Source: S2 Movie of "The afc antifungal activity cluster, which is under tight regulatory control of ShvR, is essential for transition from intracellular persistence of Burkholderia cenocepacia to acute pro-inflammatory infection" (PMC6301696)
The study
The authors inject B. cenocepacia K56-2 strains into the blood of zebrafish embryos at 30 h post fertilization and test what the transcriptional regulator ShvR and the neighbouring afc gene cluster do during infection.

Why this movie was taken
It follows one living embryo after shvR is switched on in bacteria lacking their own copy. The Tg(mpx:eGFP) embryo has green neutrophils; the bacteria, ΔshvR carrying rhamnose-inducible shvR (PrhaB:shvR), are red (mCherry). Rhamnose (2%) was injected into the circulation 24 h after the bacteria. Single panel, merged confocal stacks (83 images, 1 µm apart), one frame per hour, 24 frames. The dashed line is the embryo contour; images were rotated. Scale bar 100 µm. The printed clock runs from 5 to 28 hpi; the caption says filming starts 3 h after rhamnose (27 h after bacteria), so the clock probably counts from rhamnose injection, but its zero point is unsure. No control embryo is shown.

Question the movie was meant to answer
Do the amount and location of bacteria and neutrophils change over about a day after shvR induction, and if so, how?

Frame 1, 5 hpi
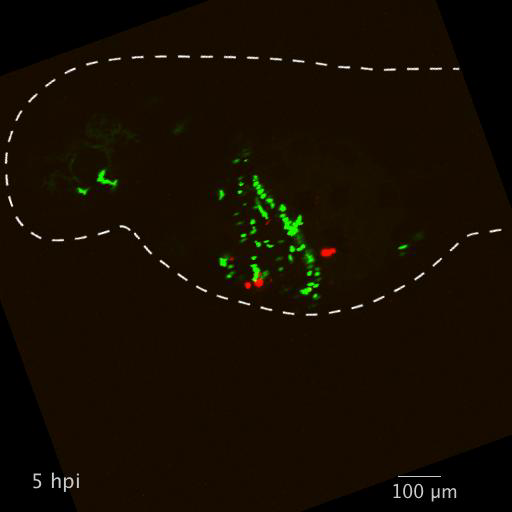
The system is a roughly two-and-a-half-day-old zebrafish embryo holding a bloodstream infection in check, or failing to, with innate immunity alone. Blood-borne *B. cenocepacia* is normally taken up mainly by macrophages, in which K56-2 multiplies before spreading and provoking fatal inflammation (PMC5501683). I take it as the study's premise, which I could not check, that bacteria lacking ShvR persist without that acute response. Here rhamnose restores *shvR* in an established infection, testing whether persistence turns into growth, dissemination and neutrophil recruitment. mCherry reports bacteria, not *shvR* expression, and macrophages are unlabelled.

At 5 hpi the infection still looks focal. Bacteria occupy two rounded clusters low in the pericardial–anterior yolk region, one elongated cluster farther back, and a few faint specks. Clusters about 20–40 µm across would fit one to a few heavily loaded macrophages, though this is a guess. The mpx-eGFP neutrophil signal concentrates in the same region, with a few cells in the head and farther back over the yolk. Some neutrophil signal abuts the ventral bacteria, but overlap in a merged stack does not prove uptake. The evenly spaced dots may be a few neutrophils shifted by heartbeat or blood flow between optical slices, so they are not a cell count. This first frame falls about three hours after rhamnose by the caption, or five if the clock counts from rhamnose, so *shvR* may already be active and this is not a clean pre-induction baseline.

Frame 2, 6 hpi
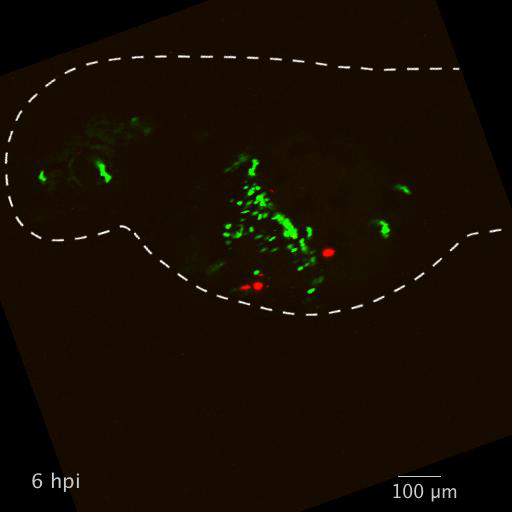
Over this hour the neutrophils redistribute while the bacterial foci stay put, so host patrolling is outpacing any bacterial spread. The large mpx-eGFP patch touching the ventral bacteria is gone, leaving one small spot close by. That contact was therefore transient, and it had not cleared the cluster or built into a lasting neutrophil aggregate. Two neutrophils lie over the posterior yolk in new positions, and those in the head have also shifted. Zebrafish neutrophils crawl several micrometres per minute, so hourly frames cannot link individual cells or separate crawling from carriage in blood. The slice-to-slice repeats also remain, so the changed dot pattern does not measure recruitment.

The mCherry foci keep similar sizes, with no clear growth or new seeding. One ventral focus has stretched while the posterior one has rounded up. This would fit bacteria packed inside living, shape-changing macrophages, though rotation or slight displacement of a bacterial clump could look the same.

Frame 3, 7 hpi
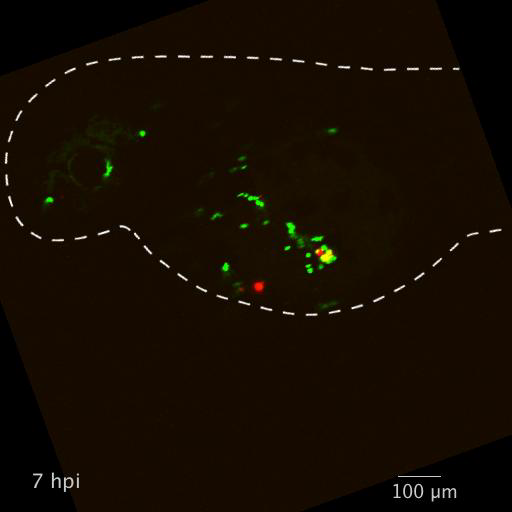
Neutrophils have now converged on one bacterial focus, the first clear sign of a targeted response rather than patrolling. At 6 hpi the posterior focus was compact with neutrophils only nearby. Now mpx-eGFP cells crowd around it and much of its mCherry overlaps theirs, while the anterior neutrophil signal has thinned and the two cells over the posterior yolk have left their positions. The bacterial signal also looks broken up and slightly wider, which would fit neutrophils engulfing bacteria from a dying or ruptured macrophage, though projection and movement between slices could mimic both.

The response is selective: the round ventral focus is unchanged and has no neutrophils against it. Rhamnose was given systemically, so local conditions probably matter, perhaps host-cell damage releasing chemoattractants; in other zebrafish infections and wounds, neutrophils amplify such signals by swarming. The stretched ventral focus has dwindled to a faint speck beside weak eGFP, from clearance, departure or a shift in depth. No clear new seeding is visible.

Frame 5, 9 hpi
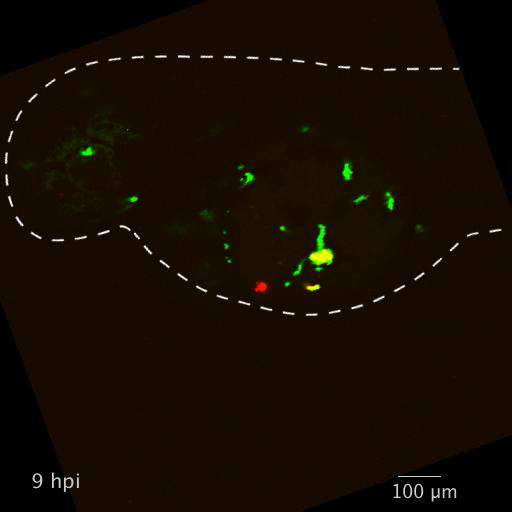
The neutrophil response at the posterior focus has lasted two more hours and tightened into an aggregate, so this is not a passing contact like the one at 5 hpi. The separate mpx-eGFP cells have closed into one mass about 50 µm wide, in which nearly all the mCherry now overlaps eGFP. Uptake by neutrophils would look like this, but so would neutrophils wrapped around infected macrophages: in earlier K56-2 infections, patrolling neutrophils often stretched completely around infected macrophages without eliminating them (PMC5501683). Bacterial signal is broader rather than depleted, so there is no sign of clearance; growth and redistribution among more phagocytes both fit. Elongated neutrophil signal reaches into the mass from two sides, probably cells migrating in or out, and more neutrophils now lie over the posterior yolk.

A small double-positive body has appeared about 70 µm ventral to the aggregate. At 8 hpi an mCherry-only fragment lay on that side of the mass, roughly 40 µm from the new body, so a neutrophil may have picked up shed bacteria; an infected neutrophil leaving the aggregate remains possible, and either could spread infection. The round ventral focus persists without neutrophils against it, so the response remains selective.

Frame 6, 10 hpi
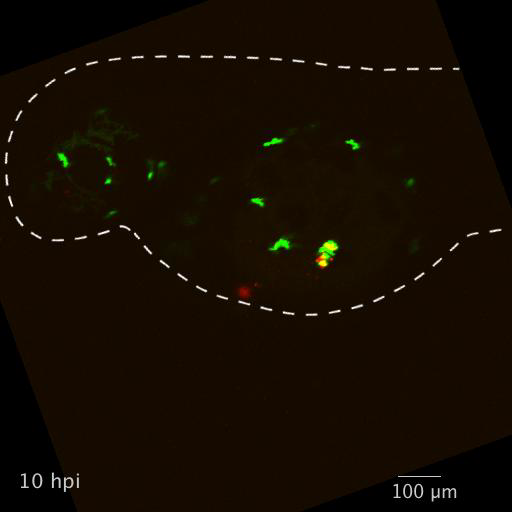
The neutrophil aggregate is reorganising, not dissolving, and bacteria persist within it. The compact mass has become a chain about 60 µm long: two foci where mCherry and eGFP overlap are separated by mostly eGFP signal, with mCherry-only fragments along the ventral end. Infected neutrophils probably moved apart, while some bacteria now lie outside them, either in unlabelled macrophages or in debris from dying phagocytes. Less projected overlap could mean partial killing, but spreading or stacking in depth would look the same.

The long neutrophil extensions are gone, and a bacteria-free neutrophil lies about 110 µm anterior, so some cells may be leaving. The separate double-positive body has disappeared from its site; it may have rejoined the chain, so it is not evidence of spread. More neutrophils appear around the eye, without obvious bacteria there, which fits patrolling.

The round ventral focus, still without neutrophils, lies about 40 µm farther forward and is dimmer and blurred. Carriage by a macrophage or a change in depth fits better than clearance.

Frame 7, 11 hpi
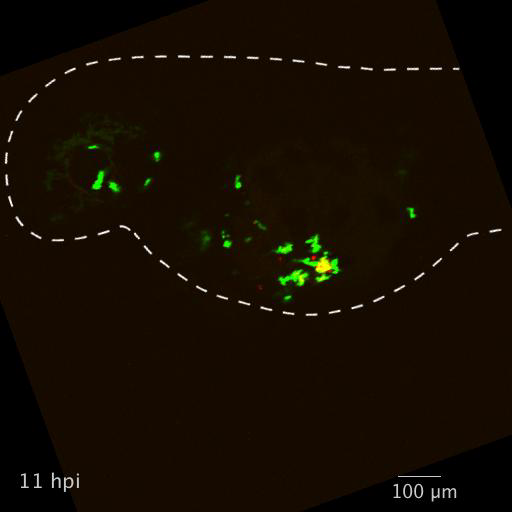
Neutrophil recruitment has sharply increased over this hour, turning the posterior focus into a cluster resembling a swarm. At 10 hpi the chain had one bacteria-free neutrophil nearby; now several mpx-eGFP groups surround a compact double-positive core, spanning roughly 150 µm. The two neutrophils over the dorsal yolk have left their positions and probably joined, though hourly frames cannot trace them. One tapering extension runs into the core from the anterior side, as expected of an incoming cell. The suggestion that neutrophils were leaving therefore looks wrong, at least for the net balance. Chemoattractants from dying phagocytes or already recruited neutrophils could drive this, but neither is visible here.

The bacteria have regrouped rather than clearly multiplied: most mCherry overlaps the core, with a few fragments outside. Weaker overlap in the anterior-ventral neutrophils suggests that bacteria are now shared among more cells.

The round ventral focus has disappeared, leaving only faint specks nearby. Macrophage movement, loss from the imaged depth or clearance could explain that; neutrophil uptake was not seen.

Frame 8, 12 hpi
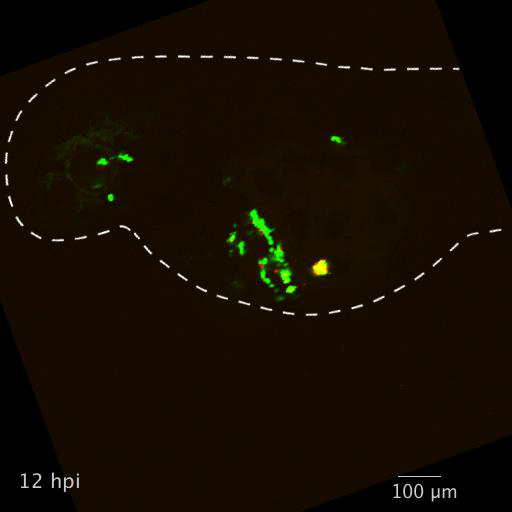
The neutrophil gathering has broken up within an hour, but the bacteria at its centre have not been cleared. The surrounding mpx-eGFP groups have left the double-positive core, which stays almost in place as a rounded body about 35 µm across. It is probably one or more heavily loaded neutrophils, alive or dying, though a macrophage that has engulfed infected neutrophils would look similar. Its persistence without a surrounding crowd suggests that the attracting signal faded or shifted, so the swarm reading at 11 hpi now looks too strong, at least for a self-sustaining one.

Most neutrophil signal now forms a band about 200 µm long over the anterior yolk, near the pericardium. Neutrophils leaving the core could have lined up along a vessel or tissue boundary there, but cells may also have come from elsewhere, and the beaded repeats again prevent counting. Small mCherry specks lie in and beside the band, so neutrophils may be carrying bacteria forward, although the specks could equally sit in unlabelled macrophages.

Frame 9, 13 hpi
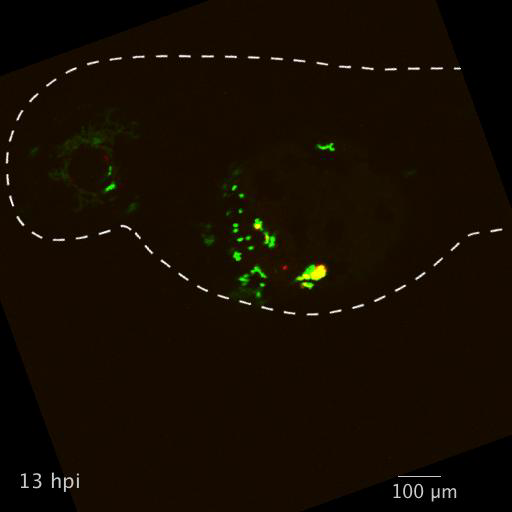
Neutrophils have re-engaged the bacterial core, so it can still draw or hold them, and my 12 hpi suggestion that its attracting signal had faded or shifted now looks premature. The rounded body has gained mpx-eGFP cells on its anterior side, one tapering away from it, making a mass about 70 µm long. The bacteria-rich part remains about as large and bright, so neither clearance nor clear growth is evident. Double-positive lobes within the new extension could be arriving neutrophils taking up bacteria or infected ones pulling away; hourly frames cannot tell which.

Farther forward, two roughly cell-sized neutrophil bodies, about 140–180 µm from the core, now contain or overlie brighter mCherry than the specks at 12 hpi. This strengthens the case for neutrophil-borne spread, although local uptake or growth is also possible. An mCherry-only speck between them and the core may be in a macrophage. The anterior band has loosened into dots, probably partly heartbeat repeats, so dispersal cannot be quantified.

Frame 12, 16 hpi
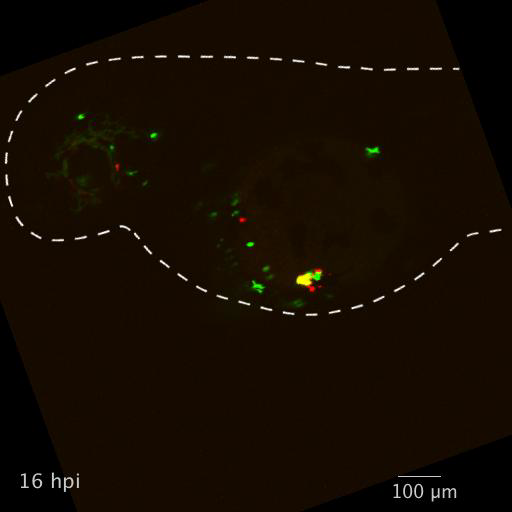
The infection remains anchored at the core while the neutrophils around it thin out, so three more hours of attack have not visibly cleared the bacteria. The anterior mpx-eGFP band persisted to 14–15 hpi, partly drawing into elongated streaks, then largely vanished by 16 hpi; neutrophils probably dispersed, moved deeper or entered the blood. The core lost its anterior extension and became mottled before condensing again into a bright double-positive mass. A neutrophil now adjoins its posterior side, and mCherry-only fragments lie outside it, suggesting bacteria released from dying phagocytes or held in macrophages.

The two forward double-positive bodies gave way within an hour to mCherry-only spots nearby, which weakens my 13 hpi case for neutrophil-borne spread. Bacteria in unlabelled macrophages briefly touched by neutrophils now fit better; one such spot apparently moved about 70 µm dorsally and anteriorly by 16 hpi. A compact mCherry-only spot appeared at the posterior margin of the eye at 15 hpi and lay about 35 µm farther ventrally along that margin at 16 hpi, if it is the same one. Its absence at 14 hpi and its shift fit bacteria carried by a moving cell, probably a macrophage, better than growth in place.

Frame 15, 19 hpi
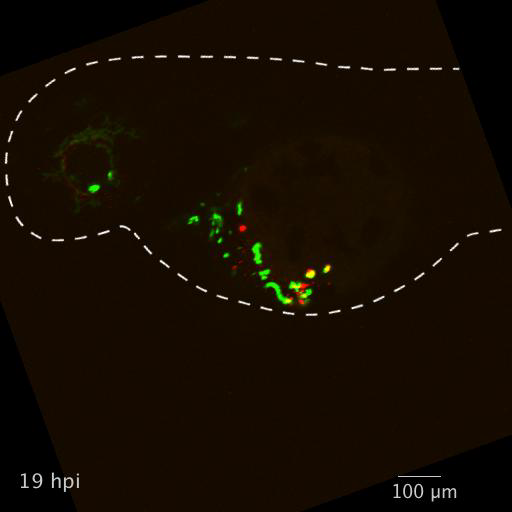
Neutrophils have returned to the infection in a second wave, so the thinning at 16 hpi was a lull rather than the end of the response. They scattered over the yolk at 17 hpi and were nearly gone from view at 18 hpi. By 19 hpi, mpx-eGFP cells line the anterior yolk border for about 200 µm, and a curved streak, probably several cells in file or one blurred by movement, ends in the bacteria.

The core began breaking up before this return, splitting into lobes with mCherry-only fragments by 17 hpi. Dying infected phagocytes releasing bacteria and attractants could explain both events, though death is not visible. A small double-positive body stood apart dorsal to the core at 17 hpi, and one lay about 30 µm farther back at 18 hpi. By 19 hpi there are two, about 50–85 µm dorsal and posterior of the fragments; the more posterior has hardly moved since 18 hpi. The early step fits local carriage by a neutrophil, but the halt that followed does not extend it.

The forward mCherry-only spot persists without neutrophil overlap, so targeting remains selective. The head spot vanished by 17 hpi, so lasting infection there is not established.

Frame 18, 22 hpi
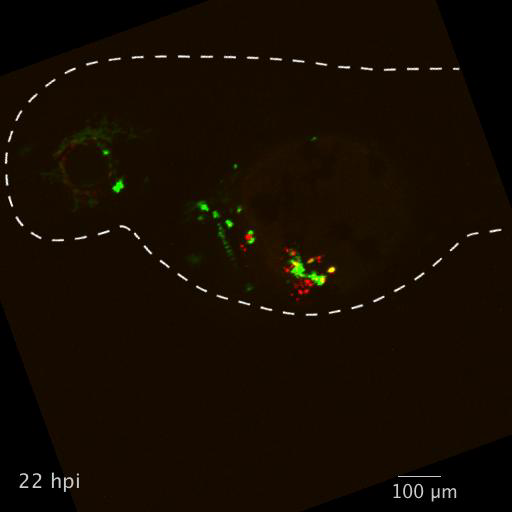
The infection focus is opening out: more bacteria now lie outside neutrophil signal, although some neutrophils have stayed engaged. They first gathered into a tight, largely double-positive cluster at 20 hpi. Then mpx-eGFP thinned at the focus and along the anterior yolk at 21 hpi, a second lull, while mCherry-only fragments spread ventrally and dorsally. By 22 hpi neutrophil signal has partly recovered, and fragments surround a branched, mostly eGFP mass, scattered across roughly 100–120 µm. Infected phagocytes probably died and shed bacteria that macrophages took up or that grew locally, but fewer covering neutrophils alone would also leave more bacteria without overlap. This fits the inflammatory spread expected from restored *shvR*, though without a control it cannot be attributed to induction.

Neutrophils have touched the forward bacterial spot since 20 hpi, and one now curves around it, so my reading of stable selectivity was wrong. Small mCherry specks beside it suggest shedding or partial breakup, and most of the spot still does not overlap eGFP.

The posterior double-positive body has barely moved in three hours, which weakens the case for active carriage; a stalled or dying neutrophil, or a macrophage that engulfed one, fits better.

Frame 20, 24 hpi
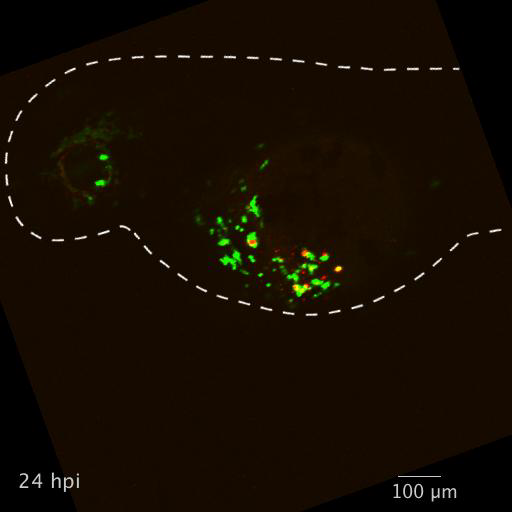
Neutrophil recruitment has risen to its broadest so far, and the balance has swung back toward contact with bacteria. Separate mpx-eGFP cells accumulated along the anterior yolk at 23 hpi. By 24 hpi they form a field stretching from there into the infection focus, too many discrete bodies to be only heartbeat repeats. Inflammatory signals probably now act over a wider area, drawing cells from blood or neighbouring tissue; neither the source nor the signal is visible.

The branched mass at the focus has split into many neutrophils across about 150 µm. Several overlap mCherry, while the ventral mCherry-only fragments are mostly gone, so the shift to bacteria outside neutrophil signal at 22 hpi did not last. Uptake, killing and dispersal all remain possible. The forward bacterial spot, partly capped at 23 hpi, now lies almost wholly within a neutrophil's outline, consistent with engulfment or with a neutrophil stretched over an infected macrophage. Faint specks between the two sites hint at shed or carried bacteria. The posterior double-positive body barely shifts; an elongated neutrophil abutted it at 23 hpi but not at 24 hpi, so it still draws visits while fitting a stalled or dead cell.

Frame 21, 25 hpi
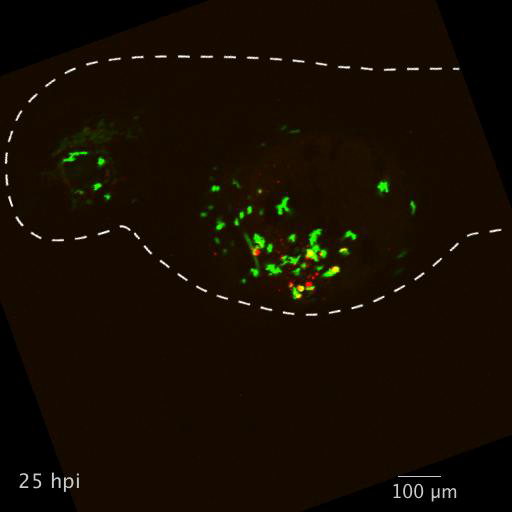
The neutrophil response is larger than at any earlier hour, with mpx-eGFP signal covering about 30% more of the trunk and yolk than at 24 hpi. Most of the gain is at the infection focus, where the signal rose by about half, so the attack is intensifying there while the dense anterior groups thin. Branched, lobed cells, shapes typical of active crawling, have also appeared over the mid and posterior yolk, far from obvious bacteria. Some probably dispersed from the anterior field, but others may have left the blood. More neutrophil signal also lines the eye, so mobilisation may extend beyond the focus.

The bacteria are not being cleared: total mCherry signal has risen by about 30% in the same hour, through growth or bacteria coming into view. Ventrally, rounded mCherry-only bodies sit beside double-positive ones, fitting bacteria in macrophages or dying phagocytes next to infected neutrophils. Faint specks between the sites hint at local dissemination. The forward bacterial spot now lies at a neutrophil's tip with over a third of it outside the eGFP outline, so the engulfment reading at 24 hpi is weaker. An elongated neutrophil again touches the posterior double-positive body, as at 23 hpi: either a new arrival, or evidence that the cell is alive.

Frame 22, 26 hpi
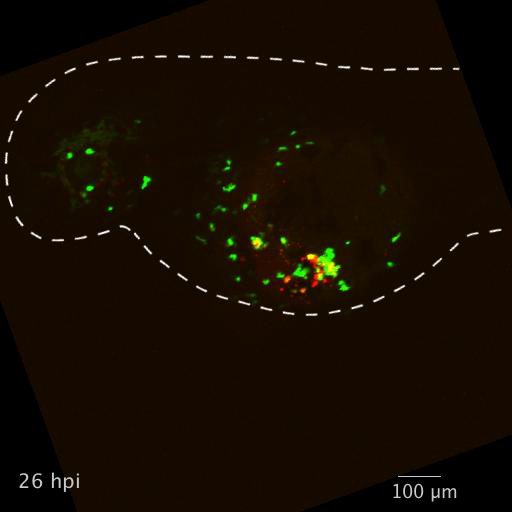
The neutrophils have pulled back together at the infection focus, and the bacteria there have regrouped with them. The separate mpx-eGFP cells of 25 hpi have merged into a lobed mass about 75 µm long, bordered anteriorly by a curved, roughly 60 µm band of mCherry, part overlapping eGFP and part not. Dying infected neutrophils shedding bacteria, or infected macrophages with neutrophils clustering against them, would both fit. Bacterial signal has risen by about 30% for a second hour in a row while total neutrophil signal fell by about a quarter. Two rises running favour growth, but bacteria gathering or shifting in depth could contribute.

The forward spot is now ringed and overlapped by eGFP, so its contact with neutrophils comes and goes, and uptake is again plausible. Fine mCherry specks and a faint diffuse mCherry haze lie between the two sites and along the anterior yolk, which supports local shedding or dissemination, although out-of-focus bacteria would look the same. The posterior double-positive body can no longer be told apart because the mass now covers its site, so whether it moved is unknown. The branched crawlers over the yolk have left their positions; mostly small, compact neutrophils remain farther out.

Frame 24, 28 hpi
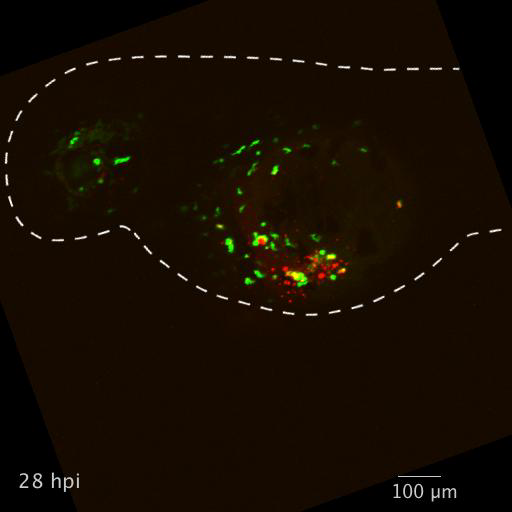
The infection focus has opened out again, and bacteria are gaining while the neutrophil response declines. At 27 hpi the mpx-eGFP cells formed one compact mass studded with bacteria; an hour later it has split, and rounded mCherry-only bodies and specks extend over roughly 150 µm. Total mCherry signal is now about twice that at 24 hpi, and neutrophil signal covers about 40% less area than at its 25 hpi peak. Clustering can hide neutrophils in a projection, but loss is plausible: in acute K56-2 infection, neutrophils and macrophages rapidly disappear (PMC5501683). Lysis and macrophages are invisible here. The forward spot is now an mCherry centre ringed by eGFP, fitting neutrophils crowding around an infected macrophage better than full engulfment; it has also roughly doubled in area since 21 hpi, which suggests local growth.

A small double-positive body over the posterior yolk, about 200 µm from the focus, appeared at 27 hpi and remains. Its eGFP is dimmer than its mCherry, so an infected neutrophil or a macrophage that ate one would fit. Another small double-positive body now lies about 100 µm anterior to the forward spot. Together they are the best evidence yet for wider spread. Elongated neutrophils align along the dorsal-anterior yolk, suggesting continued trafficking.

Across the movie, a few bacterial foci became a dispersed infection with recurrent neutrophil waves. This fits restored ShvR promoting inflammation and spread, but without a control cannot prove it.

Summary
A zebrafish embryo with only innate immunity confronts bacteria that neutrophils reach but do not visibly clear. At 5–6 hpi mCherry bacteria sat in a few compact foci, probably inside unlabelled macrophages, while mpx-eGFP neutrophils moved past them. Neutrophils converged on the posterior focus at 7 hpi and formed a largely double-positive core by 9 hpi. The two ventral foci faded or left view by 11 hpi without visible neutrophil uptake. Neutrophils gathered widely at 11 hpi, withdrew from the core at 12, re-engaged at 13 and were nearly absent at 18, yet bacteria persisted. From 17 hpi the core fragmented. Neutrophils returned at 19 hpi, thinned again at 21 and peaked at 25 hpi, filling the focus and ranging over the yolk. From 25 to 28 hpi their signal then fell by about 40% while mCherry kept rising. By 28 hpi many bacterial bodies, inside and outside neutrophil signal, spanned roughly 150 µm, and small double-positive bodies lay farther out, one about 200 µm behind the focus. Infected phagocytes probably died, shed bacteria and drew more phagocytes, but neither death nor macrophages were visible.

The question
Yes, both change, but the movie answers only partly. Bacteria went from compact foci (5 hpi) through one neutrophil-associated core (10, 13 hpi) to a wider, fragmented distribution with a second, forward site (24, 28 hpi). Total mCherry signal showed no net rise to 16 hpi, was modestly higher by 24, then about doubled by 28 hpi, to roughly 2.5 times the 5 hpi level. This suggests late growth, but dispersal, depth changes and saturated pixels limit the estimate. Neutrophils shifted from scattered or passing cells to repeated gatherings at the infection, with lulls at 18 and 21 hpi, a peak at 25 and a decline after it; motion repeats make early frames uncountable. Whether ShvR caused this remains unanswered: one embryo, no uninduced or rhamnose-only control, no pre-induction frame and an uncertain clock zero.

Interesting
1. The core alternates between compact, double-positive masses (9, 20, 27 hpi) and looser groups with mCherry-only fragments (17, 22, 28 hpi). Repeated phagocyte death and re-uptake could explain this, but bacteria also lose overlap simply when fewer neutrophils cover them. The alternation is fairly certain, the mechanism a guess. Test with a macrophage reporter, a cell-death dye and imaging every few minutes, with uninduced controls.

2. The forward bacterial spot persists from about 15 hpi, while neutrophils touch, cap and ring it from 20 hpi, and its area roughly doubles between 21 and 28 hpi. It may be an infected macrophage in which bacteria grow despite neutrophils; in earlier work neutrophils stretched around infected macrophages without eliminating them (PMC5501683). Persistence is fairly secure although hourly frames do not prove identity; its host cell is unknown. Test with an mpeg1 reporter, single-plane imaging and macrophage depletion.

3. Bacterial signal accelerates at 25–28 hpi as neutrophil signal declines, and a double-positive body with dim eGFP appears over the posterior yolk at 27–28 hpi. Neutrophils may be dying, or carrying live bacteria away, though clustering in projection and local uptake from blood are possible; confidence is low. Photoconvert neutrophils at the focus and track them with a death dye, and compare spread after neutrophil depletion.

